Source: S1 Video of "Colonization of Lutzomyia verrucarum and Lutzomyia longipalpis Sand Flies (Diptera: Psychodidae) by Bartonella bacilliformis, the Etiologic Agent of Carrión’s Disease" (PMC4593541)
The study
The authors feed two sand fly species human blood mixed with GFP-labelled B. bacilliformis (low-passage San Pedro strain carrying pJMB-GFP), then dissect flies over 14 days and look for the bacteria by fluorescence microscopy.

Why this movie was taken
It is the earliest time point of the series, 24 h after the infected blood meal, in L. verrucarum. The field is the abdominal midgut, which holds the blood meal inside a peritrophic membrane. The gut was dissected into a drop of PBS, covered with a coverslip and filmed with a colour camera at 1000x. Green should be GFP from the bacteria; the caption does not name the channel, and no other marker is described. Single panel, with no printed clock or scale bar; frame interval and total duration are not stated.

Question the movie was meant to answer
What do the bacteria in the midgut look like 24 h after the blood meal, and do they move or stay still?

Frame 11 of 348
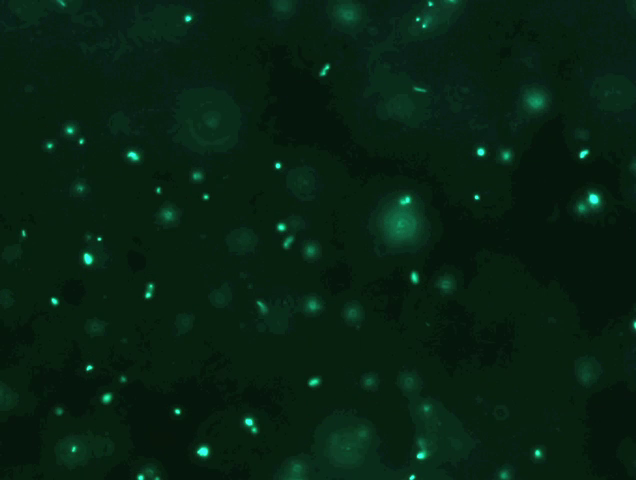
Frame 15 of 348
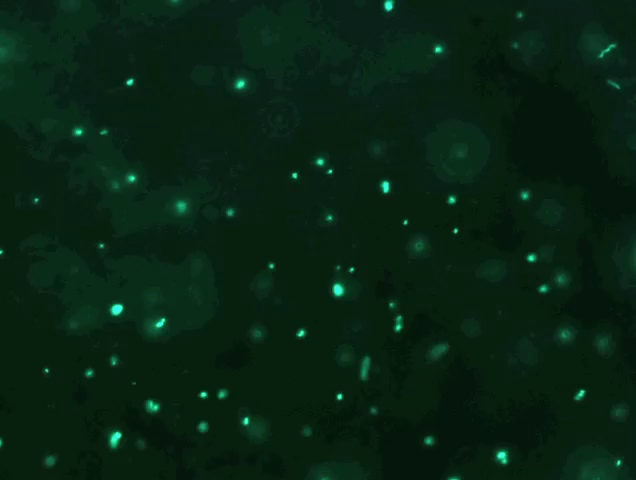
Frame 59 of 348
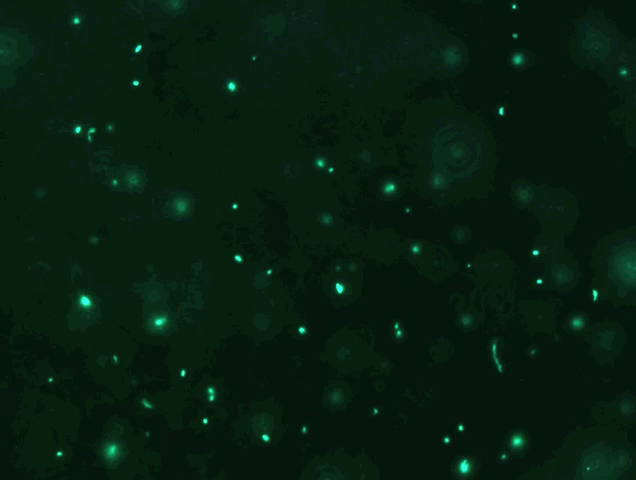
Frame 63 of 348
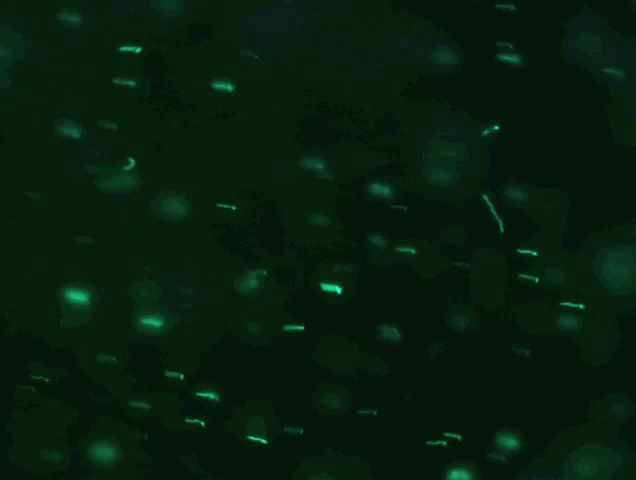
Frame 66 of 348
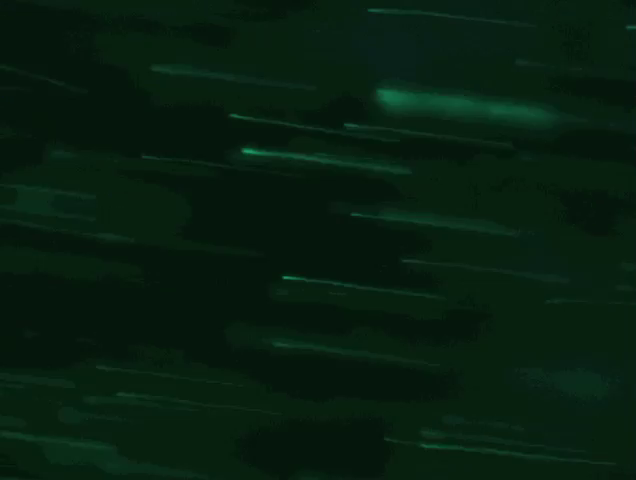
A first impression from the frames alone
Swimmers run, stop for a few frames and restart on a new heading. Seen: two swimmers shrink to dots, rest for about three to eight frames, then leave, sometimes along a new course. The large swimmer also pauses around frames 240 to 244. Established: polarly flagellated bacteria can reorient by reversing or stopping the motor, or can stick transiently to a surface. Inference: pauses could be a built-in run-pause pattern or short adhesion events, perhaps a first step toward attachment in the gut. The movie cannot separate these.

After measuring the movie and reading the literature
Swimming Bartonella stop briefly, then swim on
In fluid from a sand fly's blood-filled gut, two of three swimming Bartonella followed by hand stopped for about three to seven video frames and then swam off again, for a reason the movie cannot settle.

The cause of the stops is untested: the movie shows no flagella, depth or clock, and no stop is long enough for a diffusion test. What is seen is simpler. Of three swimmers followed by hand in gut contents taken 24 h after the blood meal, two stop and start again.

In a stretch where the stage is still, one cell left of centre runs at 10-17 pixels per frame, slows, and stays within about five pixels for frames 37-43. It leaves on a heading 45 degrees away, runs on, and stops again at 59-61. A second cell, circling on the right, stops at 59-61 too. Other cells keep swimming meanwhile, so the camera clock is not to blame. Both later restarts fall on frame 62, when the stage begins to move, so only one of the three stops is clean at both ends. A third swimmer, upper left, only slows, and the large object near frame 240 keeps drifting. Automated linking found one clean case in ten swimming tracks.

The first reader said the movie cannot separate a built-in pause from adhesion. It leans, but does not decide. Most resting dots in this movie diffuse (about 0.9 pixel per frame per axis), while cells in the 48 h movie are fixed (0.1 pixel). Over its long stop the first swimmer moves 0.8 pixel per frame, like its free neighbours. Against this, it hardly moves for three of those frames and otherwise drifts one way. The other two stops have only two steps each. I put interrupted drive at about one half and brief adhesion at one third. Swimming towards the viewer is unlikely, since the cell stays sharp and equally bright.

In the other 24 h movie one cell stops for three frames, swims on, then stops for at least thirty frames with 0.2 pixel of jitter. The long stop resembles attachment, though it creeps and lies beside debris, not an identified membrane. Automated counts beat time-shifted controls in one window there (31 against 17-22) and not clearly in the other two. The 48 h movie has almost no swimmers, so its lack of events says little.

New headings mean little alone: these cells turn 21 to 50 degrees per frame while running.

The paper reports motility and adherence to the peritrophic membrane; I found no stops or tracks in the passages read or in Figures 2 and 3. Run-stop-restart is known in a related alphaproteobacterium, and transient adhesion during circling is cited for E. coli. What remains new is only the sighting in this species.

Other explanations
1. Transient adhesion or loose tethering to coverslip, debris or membrane: about 0.33 for the brief stops. For: circling typical of near-wall swimming; C's 0.2 px steps at 39-41. Against: jitter over the whole stop exceeds that of fixed S3 cells, though a loose tether could jiggle. For the one long S2 stop (0.22 px/axis, at least 30 frames, like the S2 resident median 0.25) adhesion is favoured, about 0.75; it lies beside bright debris, not an identified gut membrane, and it creeps about 6 px, which speaks somewhat against a firm bond.
2. Swimming along the optical axis or nose-on against a surface: about 0.08. Against: C stays sharp at constant brightness over 35-43 (peak 187-192); B and C stay elongated at 59-61. For: C is round (12 x 11 px) at 36-43.
3. Collision with other cells or unlabelled red cells: about 0.05. No contact seen for B or C; red cells would be invisible here.
4. Camera, stage or tracking artefact: about 0.04 for the stops (still field, other cells swimming); higher for the two frame-62 restarts.

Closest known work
Nearest opened: PMC9198570 (passages read), R. sphaeroides, also an alphaproteobacterium: smooth swimming punctuated by motor stops, then a new direction. Same: run, stop, restart. Differs: one non-polar flagellum, with motor stopping demonstrated. Left as new: only the sighting in B. bacilliformis from gut contents.
PMC8755817 (passages read): cites short stops ('transient adhesion events') interrupting circular near-surface paths of E. coli O157:H7; nearest for the adhesion rival.
PMC13188907 (passages read): P. aeruginosa pauses in agar, and cites run-reverse-pause in liquid; single polar flagellum.
PMC6434794 (passages read): B. bacilliformis has 2-16 unipolar flagella and motility correlates with red-cell adherence; no stop pattern in those passages.
Not opened (search openings only): PMC9021275, lophotrichous model with pauses of motor rotation between modes; PMC3812076, track segmentation in R. sphaeroides.

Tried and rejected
Plain automated linking gave dozens of stop or start events in S2 and S3; most are swaps between passing streaks and resident dots, so those counts were dropped. The stricter test with time-shifted controls still has a high chance rate in crowded fields: an excess in one S2 window, not a rate. An apparent earlier stop of C (22-24) was set aside: focus had just changed and another dot overlaps. Swimmer A as a stopper: rejected, it only slows. Tracking of the S2 long stop after frame 228 jumped to a neighbour and was dropped. New heading as a sign of a special event: rejected, turns while running are large. Seconds and micrometres not attempted: no clock or scale.

